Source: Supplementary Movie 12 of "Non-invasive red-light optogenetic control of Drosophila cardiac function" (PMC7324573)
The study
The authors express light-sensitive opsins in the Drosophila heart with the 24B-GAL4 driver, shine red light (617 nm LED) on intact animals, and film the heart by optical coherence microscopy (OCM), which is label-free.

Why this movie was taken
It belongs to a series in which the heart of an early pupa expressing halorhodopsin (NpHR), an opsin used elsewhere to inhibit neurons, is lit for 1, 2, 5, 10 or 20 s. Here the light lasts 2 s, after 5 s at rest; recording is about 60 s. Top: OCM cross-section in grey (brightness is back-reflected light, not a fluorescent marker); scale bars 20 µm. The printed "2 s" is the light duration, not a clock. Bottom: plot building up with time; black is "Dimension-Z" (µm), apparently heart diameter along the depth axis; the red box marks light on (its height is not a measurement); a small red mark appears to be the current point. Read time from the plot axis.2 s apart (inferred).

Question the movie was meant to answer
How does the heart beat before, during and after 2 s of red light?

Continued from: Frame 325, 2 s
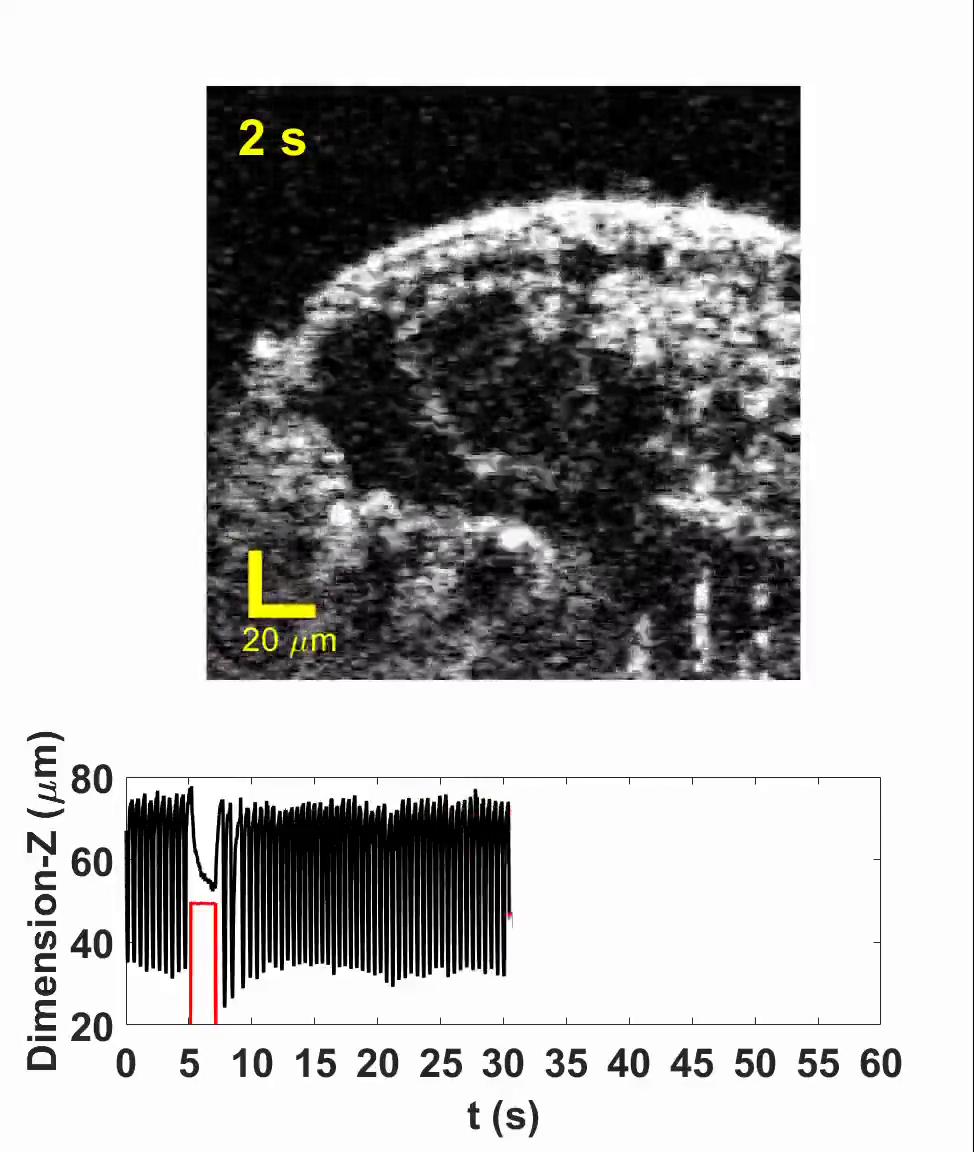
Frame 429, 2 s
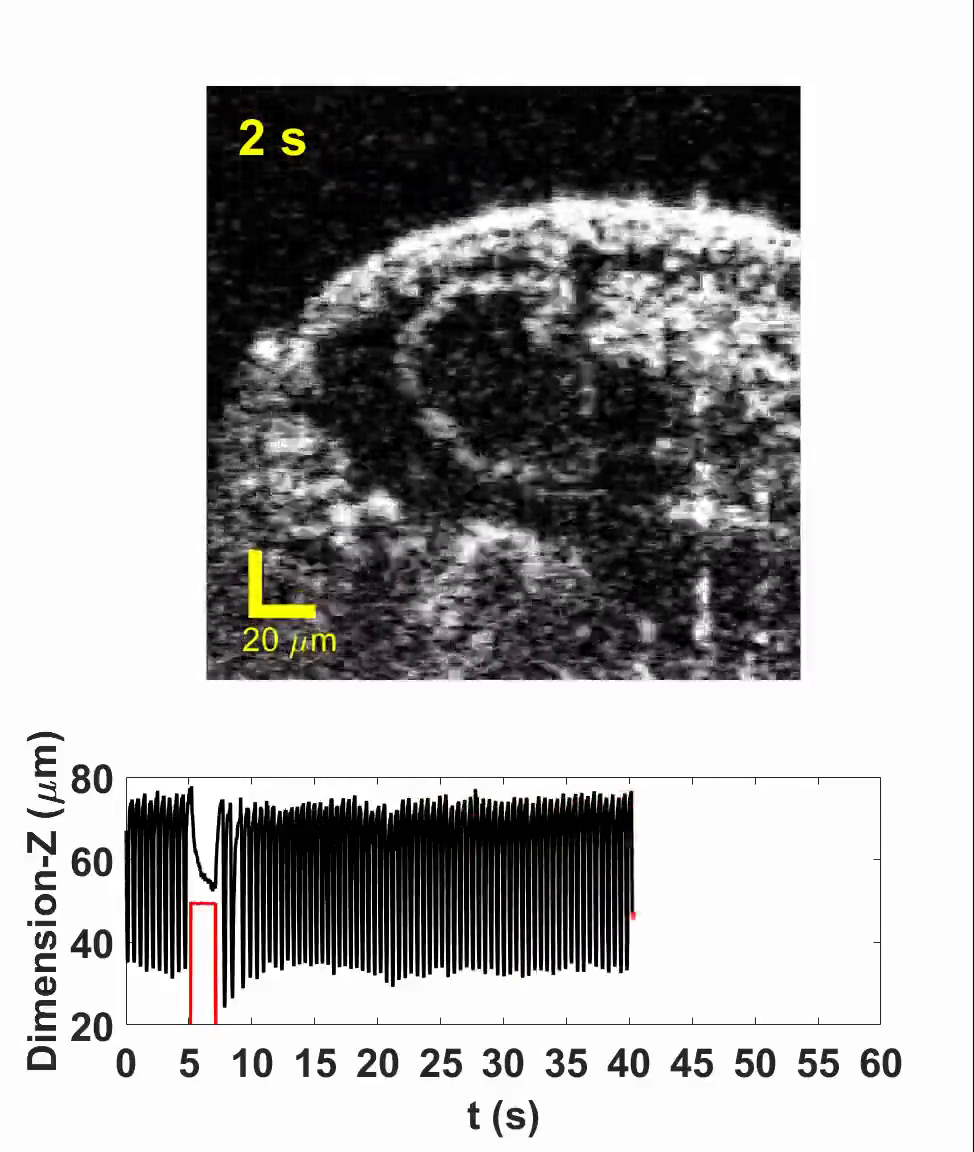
The heart keeps beating steadily in the dark from about 30 to 40 s, with no pause and no repeat of the 21 s disturbance. Beats stay roughly half a second apart and minima hold near 32-35 µm, while maxima rise slightly, from about 74 to 76 µm. Each stroke still removes a little over half the tube's depth, as it did before the light, so excitability, contraction and relaxation all appear restored. The small gain in relaxed width could reflect slightly better calcium clearance or filling, but it is within the earlier beat-to-beat spread.

The heart is now contracting again, falling from about 76 to 46 µm in roughly 0.2 s, and its wall draws into a ring around the lumen. The far side beside the grainy tissue can be traced too, so the tube narrows from both sides, to about 40 µm across. More than 30 s after the light, nothing suggests lasting damage from the 2 s arrest.

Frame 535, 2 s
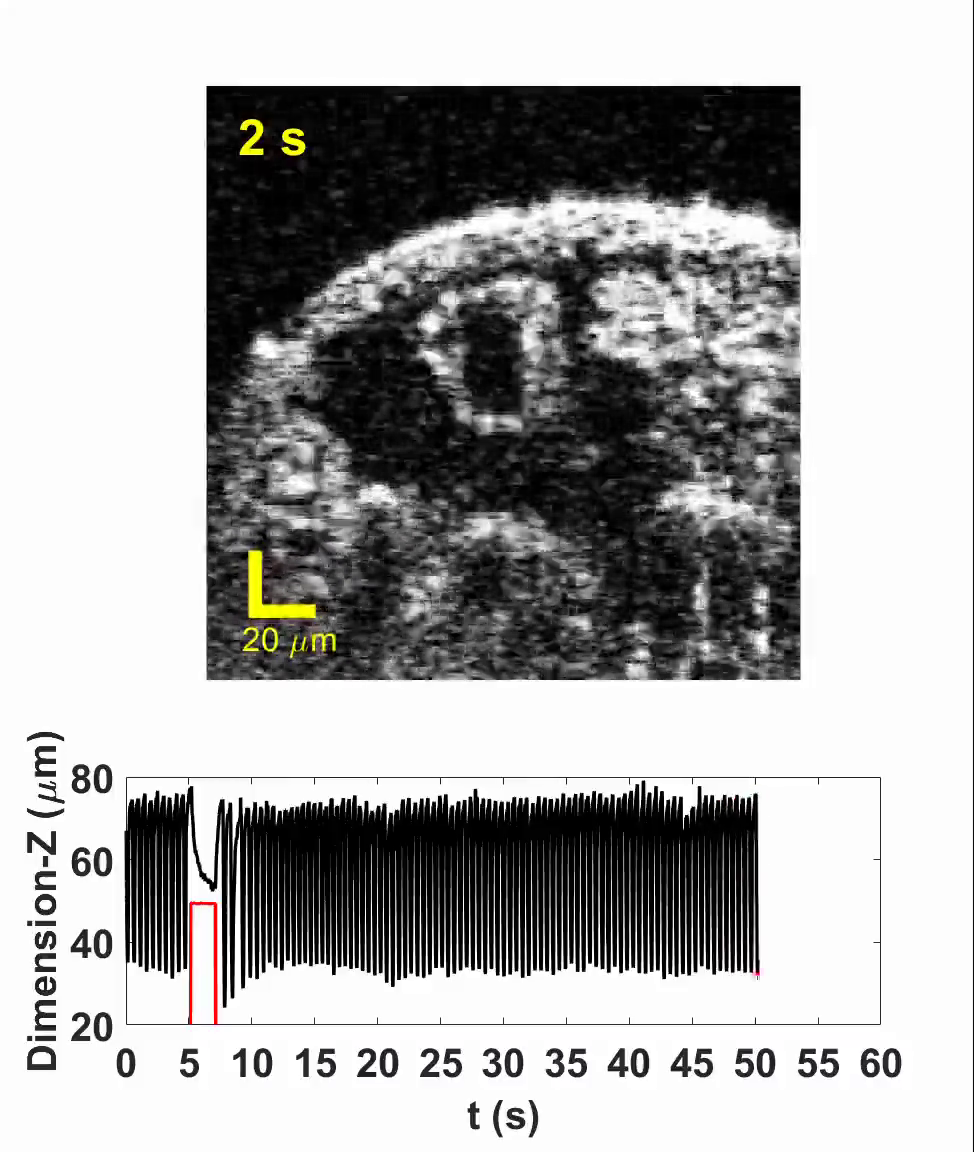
The heart is still beating steadily in the dark from 40 to 50 s, and the cross-section now catches it near full contraction. The cardiomyocytes have drawn the wall into a thick, closed ring around a slit-like lumen about 32 µm deep and only some 15-20 µm wide. The sides therefore close in more than the depth does, probably because the muscle shortens around the tube, so the depth trace understates how much lumen is lost. The wall beside the grainy tissue now stands clear, with fluid around it, confirming that both sides move inward. The ring looks thicker than in the half-contracted heart, supporting the idea that shortening cells thicken.

Beats stay roughly half a second apart and minima near 32-34 µm. Maxima reach about 79 µm near 41 s, dip to about 70 µm near 44 s, then return to about 75 µm. The surrounding tissue again keeps its place, so this is probably spontaneous variation in the heart or its attachments rather than body movement or a delayed NpHR effect. Unchanged minima suggest that filling or relaxation varied, rather than contraction.

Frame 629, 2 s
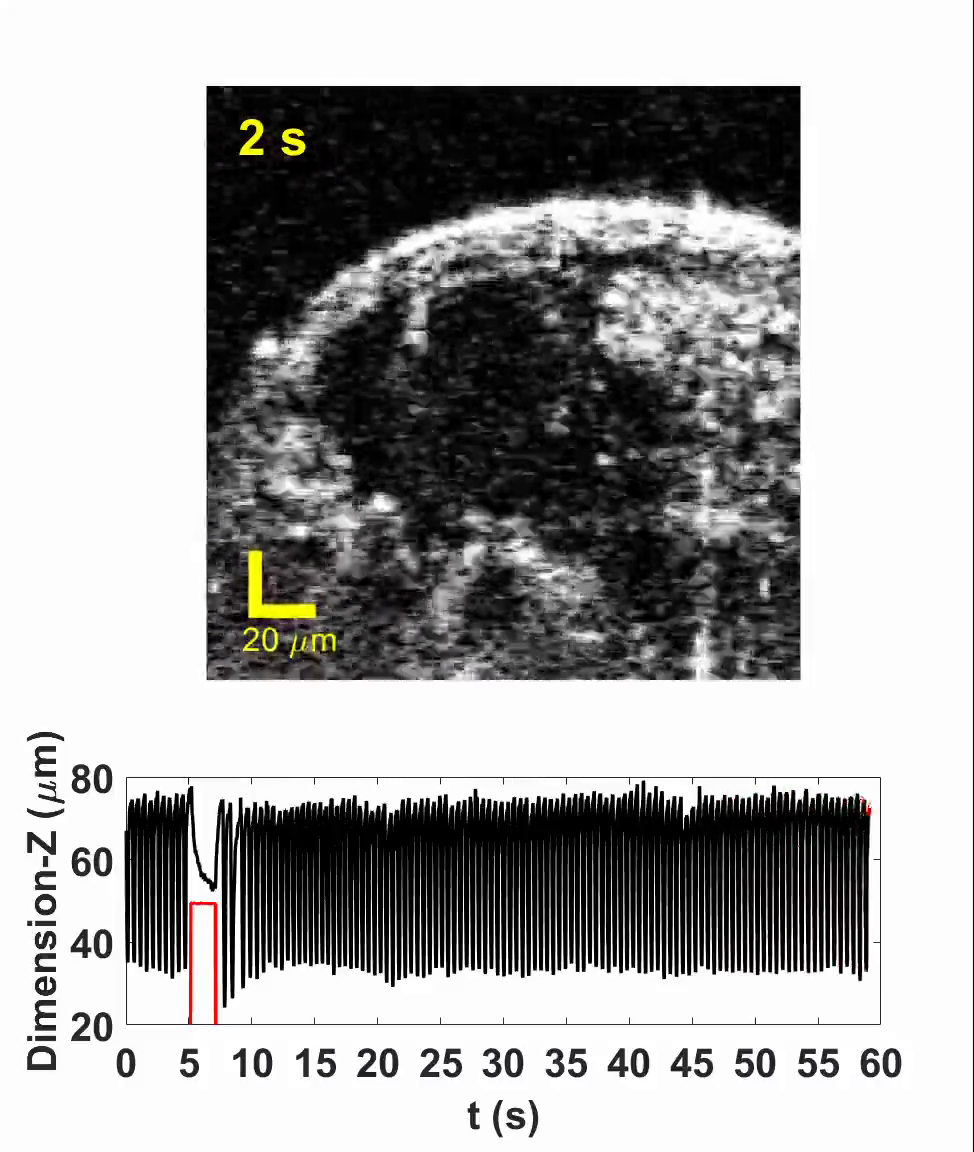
The heart ends the recording beating as it did before the light, now wide open at about 72 µm near 59 s. From 50 s it keeps contracting roughly every half second, with minima mostly near 32-34 µm and one near 31 µm, and maxima of about 74-77 µm, without another pause.

From the closed ring of the last note to this open state, the roof stays close under the dorsal body wall while the floor travels most of the added depth. The dorsal side is therefore probably tethered, as expected from fly heart anatomy, so each contraction mainly lifts the floor and draws in the sides. The relaxed wall is again stretched thin, leaving only a patchy rim.

Overall, the 2 s pulse stopped a regular beat, a few slow, deep strokes followed, and the rhythm recovered within seconds and lasted about 50 s. This fits reversible NpHR inhibition, but without an opsin-free heart the movie cannot exclude a direct effect of light or heat.

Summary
The fly heart is a muscular tube under the dorsal body wall. Its cardiomyocytes shorten together to drive hemolymph, then relax and let the tube refill. In this early pupa it beat about twice per second in the dark for 5 s, narrowing from roughly 75 to 33 µm in depth. The muscle drew the wall into a thick ring, mainly by lifting the floor and closing the sides, because the roof stayed near the body wall. From about 5 to 7 s of light, beating stopped and the heart flattened smoothly from about 77 to 53 µm deep while staying thin-walled and about 60 µm wide. NpHR is known to pump chloride inward, so it probably hyperpolarized the cardiomyocytes below threshold. After the light, the heart reopened to about 74 µm, then made a few slow, deep strokes, the first reaching 24 µm. Half-second beats returned by about 10.5-11 s, ran about 10% fast from 12 to 20 s, then settled to the resting rate and lasted to 59 s, apart from small dips in relaxed width near 21 and 44 s.

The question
The movie answers how this heart beats clearly, but the cause only partly. Before light it beats regularly about every half second. During the 2 s of light it makes no beat, and the cross-sections show a relaxed, flattened tube rather than a contracted ring. Afterwards it reopens, beats slowly and deeply, and recovers its beat interval within 3-4 s, with a slight overshoot in rate. One animal without an opsin-free control cannot establish that NpHR, rather than light or heat, caused the arrest. In larvae, however, bright yellow light stopped hearts carrying this driver and pump but not those carrying the pump gene without the driver [PMC6789470].

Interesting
1. The silenced heart flattens, then reopens before its first beat when the light ends. Its floor lifts off the tissue beneath and the neighbouring lobe settles, while the body surface stays still. 24B-GAL4 may also put NpHR in alary muscles, whose relaxation would release outward pull on the heart; the thin, wide wall makes residual cardiomyocyte tone less likely. The 1 s and 10 s recordings of this series flatten the same way. The flattening is clear, the cause a guess. Heart-only and alary-only drivers, with calcium imaging, could separate these.

2. The first strokes after light are deepest but slow, although the heart starts no wider; a mild quickening follows. Calcium stores may have loaded during the pause, and chloride may have altered excitability. I am confident of the pattern, moderately of the store idea. Calcium imaging, SERCA knockdown and longer pulses would test it.

3. Relaxed width dips near 21 and 44 s. Near 21 s several minima deepen too, but near 44 s they do not change. Surrounding tissue does not visibly shift at either time, so filling, outward tension or muscle tone may vary spontaneously. Confidence is low with two events. Longer unlit recordings would help.

